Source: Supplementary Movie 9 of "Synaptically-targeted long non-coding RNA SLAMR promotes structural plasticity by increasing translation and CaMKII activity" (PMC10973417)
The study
The authors study where SLAMR is found in neurons, how it behaves there, and what it does, using live imaging, knockdown, overexpression and mouse behaviour.

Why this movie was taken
It compares full-length SLAMR with two shortened versions in cultured rat primary hippocampal neurons (15 days in vitro). The RNA carries MS2 hairpin loops, which bind the fluorescent coat protein MCP. Green is MCP, showing reporter RNA granules (MCP not bound to the RNA can also give green signal); red is PSD95-mCherry, used to label dendritic spines. Three stacked panels, each a stretch of dendrite: top, full-length MS2-SLAMR; middle, nucleotides 92-289 deleted (Δ92-289); bottom, nucleotides 898-1130 deleted (Δ898-1130). Total dendrite length is 100 µm. Spinning disc confocal; the paper describes 5 min recordings at about 1 frame per second for this type of imaging. Playback is 30x real time. No clock is printed.

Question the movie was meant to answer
How do the green granules behave along the dendrite and relative to the red spots, and does this differ between the three RNA versions?

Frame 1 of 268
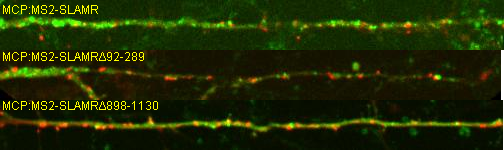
Each strip is a stretch of dendrite from a cultured hippocampal neuron, the process that receives synapses and can take in RNA exported from the cell body. In neurons generally, RNAs are packed with proteins into granules that kinesin and dynein pull both ways along microtubules, with pauses and occasional capture near synapses. MCP bound to the MS2 hairpins reports SLAMR, and PSD95-mCherry marks postsynaptic sites. Deleting nucleotides 92-289 or 898-1130 tests whether those regions, perhaps by binding proteins, are needed for granule assembly, transport or anchoring.

At the start, the full-length dendrite carries MCP as many granules and large clumps, densest at one end, with smaller puncta along the shaft, some overlapping PSD95. A few PSD95 spots sit off the shaft, as expected for spine heads. In Δ92-289, MCP fills the thick segment before a branch point, probably the proximal part, and thins to scattered puncta beyond it. In Δ898-1130, MCP runs as a nearly continuous band with few distinct granules, which could be unbound MCP or dispersed RNA. Expression level and dendrite calibre could also contribute to these differences, and overlap with PSD95 in a narrow shaft does not prove residence in spines. One frame cannot show which granules move.

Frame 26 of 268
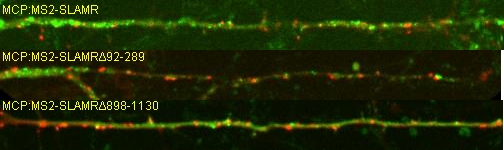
Most of the MCP-labelled material stays parked over these roughly 25 s, but single granules of both shortened RNAs make long directed runs. Farther along the Δ92-289 dendrite, a faint granule travels about 16 µm away from the thick segment at roughly 0.65 µm/s, passing several PSD95 spots without stopping. In Δ898-1130, a granule stands out against the continuous band and covers about 7 µm in 12 s at about 0.6 µm/s; some 8 s later one is moving the opposite way, possibly the same granule after a reversal. Such straight, sustained runs fit motors on microtubules; in other hippocampal dendrites RNA granules run at about 1 µm/s in both directions (PMC10946522). Neither deleted region is therefore strictly needed for a granule to be carried.

In the full-length dendrite, the large clumps keep their places beside the same PSD95 spots, while small puncta in the gaps brighten, fade and shift slightly. The clumps are probably tethered, or too large or crowded to be hauled. The bright distal Δ92-289 punctum also stays at its PSD95 spot, so that RNA can both travel and linger. PSD95 spots hold position in all three, as expected for anchored postsynaptic scaffolds, making them useful landmarks.

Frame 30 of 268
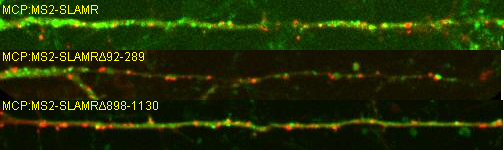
A second Δ92-289 granule now makes a short directed run, this one near the branch point. Just beyond the fork, an MCP punctum sits still for the first couple of seconds, then shifts about 1 to 1.5 µm toward the thick segment within the next two, ending over a small PSD95 spot at the fork. That is roughly 0.5 to 0.7 µm/s, within the range of motor transport and more directed than local jitter. If the thick segment is proximal, the run is retrograde, but dendritic microtubules have mixed polarity, so either dynein or a kinesin could drive it. Whether the granule stops at the PSD95 spot or only passes it is not yet clear. Farther out, faint Δ92-289 granules keep moving in both directions.

The Δ898-1130 granule is also under way, advancing about 2 to 3 µm along the band, so this RNA is being carried too. The full-length clumps stay beside their PSD95 landmarks; their brightening at the end is shared by the background, so it does not indicate RNA arriving.

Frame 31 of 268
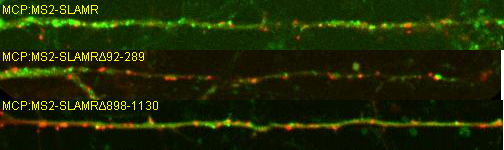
The Δ92-289 granule that made the short run has paused at the fork, holding its place over the small PSD95 spot for this one further second. One second is too brief to tell capture from an ordinary pause between motor-driven steps. A brighter PSD95 spot lies across the shaft, about 1.4 µm away, so the RNA is at most near one of two synaptic sites, and overlap in a narrow shaft cannot show entry into a spine.

The full-length clumps also stay put beside their PSD95 landmarks. MCP looks dimmer and more broken into separate granules, but the background falls with it, reversing the brightening just before, so this is not evidence of clumps splitting or releasing RNA. The Δ898-1130 granule continues its run by roughly another micron. One second cannot separate the three RNAs by mobility.

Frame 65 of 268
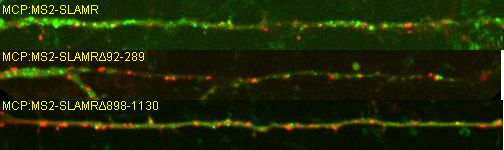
A Δ898-1130 granule completes a long run, so RNA without nucleotides 898-1130 can still be hauled over tens of micrometres. It covers about 30 µm in these roughly 34 s, at close to 1 µm/s, passing many PSD95 spots, then slows to about 0.4 µm/s and is lost against a bright, stationary MCP punctum next to a PSD95 site. Unbound MCP could explain the smooth band, but not this discrete traveller.

The Δ92-289 granule leaves the small PSD95 spot at the fork after about 5 s and steps 1.5 µm into the mouth of the thick dendrite within 2 s, so its stop there was a pause, not lasting capture. It then holds for nearly 30 s, perhaps through motors stalling, a weak tether or crowding. Farther out, another Δ92-289 granule runs about 16 µm toward the thick segment at about 1.2 µm/s, pauses at a PSD95 spot, and one then heads back out more slowly, which looks like a reversal.

In the full-length dendrite, the large clumps stay beside their PSD95 landmarks, but a faint granule crosses that region away from the granule-dense end, covering about 17 µm in 9 s, near 2 µm/s. Moving and parked pools therefore share the same stretch.

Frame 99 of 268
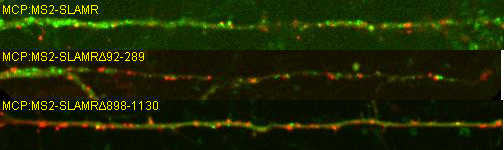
Full-length SLAMR granules make fast runs both ways past the parked clumps. One, probably the granule already seen heading away from the dense end, covers about 25 µm in some 14 s, near 2 µm/s. In the last 6 s another runs the other way at a similar speed, while a third moves in the same direction as that one at about 1 µm/s. Fast bidirectional runs fit kinesins and dynein sharing the same tracks.

In Δ92-289, a granule runs about 10 µm toward the thick segment early on, while the one at its mouth stays parked, bringing its stop to about a minute. About half of the granules of another neuronal RNA also stayed stationary for a minute (PMC6639396). The distal Δ92-289 punctum remains at its PSD95 spot, so lingering near synapses does not require nucleotides 92-289.

In Δ898-1130, a faint granule runs about 9 µm at about 1.2 µm/s, in line with the earlier long run and possibly its continuation. Shortly after, another punctum hops about 2.6 µm the opposite way in 2 s and then stays put, so this RNA also pauses. The off-shaft PSD95 spot in the full-length dendrite, probably a spine head, gains no detectable MCP.

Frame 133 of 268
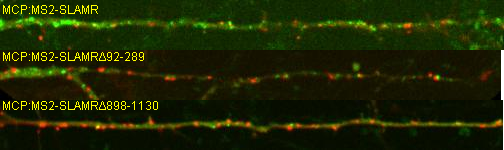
A full-length SLAMR granule that had long been parked beside the large clump is released and carried off. The small MCP punctum holds in the gap for most of the interval, then in the last 5 s or so leaves, passes through the neighbouring cluster and reaches a PSD95 spot about 6 µm away, still moving at over 1 µm/s toward the granule-dense end. A parked granule can thus switch to motor transport within a second or two. Early in the interval the fast inbound run finishes the same way, having covered about 25 µm in all. Late on, another granule races about 24 µm in the opposite direction in some 11 s. The large clumps stay put.

The parked Δ92-289 granule seems to be held loosely rather than locked in place. Over these roughly 34 s it creeps about 0.7 µm back toward the fork, while the PSD95 spots there hold still, so the dendrite itself has not shifted. At about 0.02 µm/s this is far slower than its earlier run and fits confined diffusion, a weak tether being dragged, or opposing motors nearly in balance.

Δ898-1130 shows no further clear run here, only the band and its stationary puncta.

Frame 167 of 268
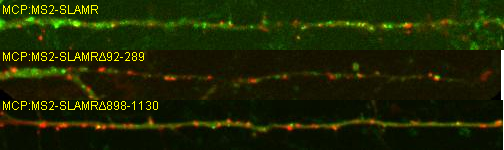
Full-length SLAMR shifts in two places, each time ending near a PSD95 spot. In the granule-rich middle of the dendrite, an MCP granule leaves its cluster and moves about 3 µm within some 4 s, stopping about 1 µm from a PSD95 spot and staying there for the rest of the interval. A few seconds later, part of the large clump breaks away: the clump is one long mass for the first 19 s or so, then over about 3 s its far part shifts about 1.8 µm, a gap opens, and a bright granule lies over a neighbouring PSD95 spot, where it remains for at least 11 s. Both moves, at roughly 0.6 to 0.8 µm/s, are consistent with a motor step followed by a stop. The clumps are therefore not wholly immobile: they can probably release granules. Local capture at these synapses is plausible, but the stops are still short, and overlap at the shaft edge cannot show entry into a spine. The off-shaft PSD95 spot still gains no visible MCP.

The parked Δ92-289 granule stops creeping and holds beside the fork, while its neighbour fades and rearranges. Δ898-1130 shows no clear run in this interval.

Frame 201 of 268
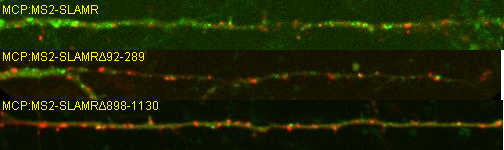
The full-length SLAMR granule that left the large clump stays near its PSD95 spot for all of these roughly 34 s, but loosely. It holds at first, then by about 17 s slips back roughly 0.5 µm toward the clump, exposing more of the PSD95 spot. It partly overlaps that spot again within about 10 s and remains there, while MCP fills the gap behind it. The break from the clump was therefore not a clean separation: material is probably exchanged or shuffled between them. A weak tether near the synapse, confined diffusion or balanced motors could all hold it this way, and spine entry remains unproven. The other relocated full-length granule, in the middle of the dendrite, also stays beside its PSD95 spot throughout, a dwell now near 50 s. The off-shaft PSD95 spot still gains no visible MCP.

The parked Δ92-289 granule wobbles by less than 0.5 µm, while a punctum in the side branch stays beside its PSD95 neighbour. In Δ898-1130, small MCP puncta also hold their places within the band. All three RNAs are mostly parked now, which shows how intermittent the runs are.

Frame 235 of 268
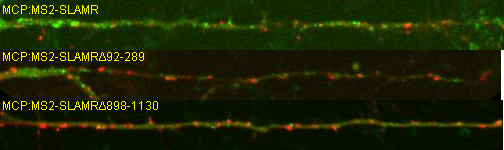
Granules of two RNAs leave sites beside PSD95, so even long stays near synapses are reversible. In Δ92-289, the distal MCP punctum holds at its PSD95 spot for the first 19 s or so, then moves about 2.2 µm further from the branch point within 3 s, pauses for about 10 s, and advances again to nearly 4 µm away, while PSD95 stays put. At about 0.7 µm/s, the first step fits motor transport after release from a tether or re-engagement of a motor. Another Δ92-289 granule runs about 8 µm away from the fork at about 1 µm/s.

In full-length SLAMR, the granule parked for over 50 s beside a PSD95 spot departs within the first 7 s, moving about 2 to 3 µm to the edge of the next, brighter PSD95 spot, where it soon fades from view. In other neurons too, dendritic RNA granules dock near PSD95 and later leave (PMC6639396). Later, another full-length MCP clump that was steady for over 20 s jumps roughly 2 µm toward the granule-dense end in about 4 s, stopping across the shaft from a PSD95 spot. The two larger clumps stay. Δ898-1130 shows no clear run.

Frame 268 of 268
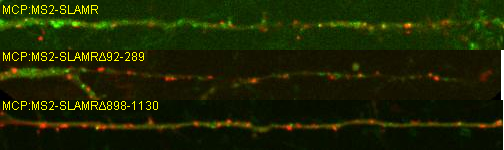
The Δ92-289 granule that left its synaptic site reverses and comes back, showing that one granule can be driven both ways within half a minute. It reaches about 5 µm from its PSD95 spot, waits several seconds, then moves back about 4 µm in some 4 s, near 0.9 µm/s. It stops about 2 µm short of the spot and stays roughly 20 s, so it returns to the neighbourhood without regaining its earlier overlap. Meanwhile another Δ92-289 granule sets off close by and runs about 20 µm toward the thick segment at about 1.2 µm/s, passing PSD95 spots and reaching a granule creeping the other way. Near the fork, the parked granule only wobbles and dims.

Full-length SLAMR moves in steps. The clump that had hopped toward the granule-dense end advances about another 1 µm within some 6 s, clearing the PSD95 spot across the shaft, and soon afterwards merges with the MCP-rich material there or leaves focus. The two larger clumps remain, and the off-shaft PSD95 spot still gains no visible MCP.

Δ898-1130 ends as a dimmer band with a few stationary puncta, but its earlier 30 µm run shows that it too can be transported. Across the movie, all three RNAs combine long stops with intermittent runs, and one dendrite each cannot establish a difference.

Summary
Dendritic RNA granules are generally hauled along microtubules by kinesin and dynein, with pauses and occasional local capture. Here most MCP-labelled material stays parked while PSD95 scaffolds hold position, but single granules of all three RNAs make long directed runs. In Δ898-1130, a granule moves about 7 µm in the first 12 s; from about 20 to 64 s one travels about 40 µm the other way at near 1 µm/s, and a further 9 µm run follows at 76-83 s. In Δ92-289, granules run 16 µm outward (0-26 s), 16 µm inward (36-49 s) and 20 µm inward (250-267 s), and one steps to the fork and beyond (28-36 s), then stays parked. Full-length granules run about 17 to 25 µm in either direction, the fastest near 2 µm/s (55-79, 94-106, 122-134 s). Full-length granules also relocate to PSD95 sites (147-151 and 152-155 s), and one of these leaves at about 203 s. A distal Δ92-289 punctum leaves its PSD95 spot at about 220 s and returns to within 2 µm of it by 248 s. The Δ898-1130 band dims steadily, but bleaching could explain this, so RNA loss cannot be inferred.

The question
Granules behave similarly in kind in all three versions: long stops, some beside PSD95, broken by runs in both directions that pass many PSD95 spots (full-length 31-133, Δ92-289 1-65 and 201-268, Δ898-1130 1-99). Neither deleted region is strictly required for movement. Δ898-1130 looks different here, with a smoother band, fewer distinct granules and no clear run after about 90 s, but the band and its dimming hide faint granules. The study's recording of MCP alone (Supplementary Movie 1) shows a smooth dendrite and no runs, so the travelling puncta are best read as RNA-bound MCP. One dendrite per RNA, unequal expression and few events prevent a firm comparison of run frequency, speed or dwell time. Entry into spines is not shown.

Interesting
Large full-length clumps may be reservoirs that exchange granules, since one appears to shed material and partly refill the gap (133-201). Confidence is moderate, because crowded granules may only be shuffling. Photoactivating or bleaching one clump would test exchange.

Synaptic dwelling is probably reversible: a full-length granule and a Δ92-289 punctum each leave a PSD95 site, and the latter returns nearby (201-268). Departure is fairly certain; whether PSD95 sites hold granules longer than chance is not. Dwell times at PSD95 versus random shaft sites, with and without glutamate uncaging, would test this; another dendritic RNA docks and undocks near PSD95 in an activity-dependent way (PMC6639396).

The deleted regions may help granules run fast rather than run at all. The quickest full-length runs reach about 2 µm/s, while most of those found in the mutants are near 0.6 to 1.4 µm/s, and Supplementary Movie 8 leans the same way. Confidence is low, with few runs and faint granules. That movie's Δ898-1130 dendrite also contains distinct moving granules, so the smooth band here need not mean failed packaging. Faster imaging of many matched dendrites, with single-molecule FISH to separate RNA from free MCP, would test both points.

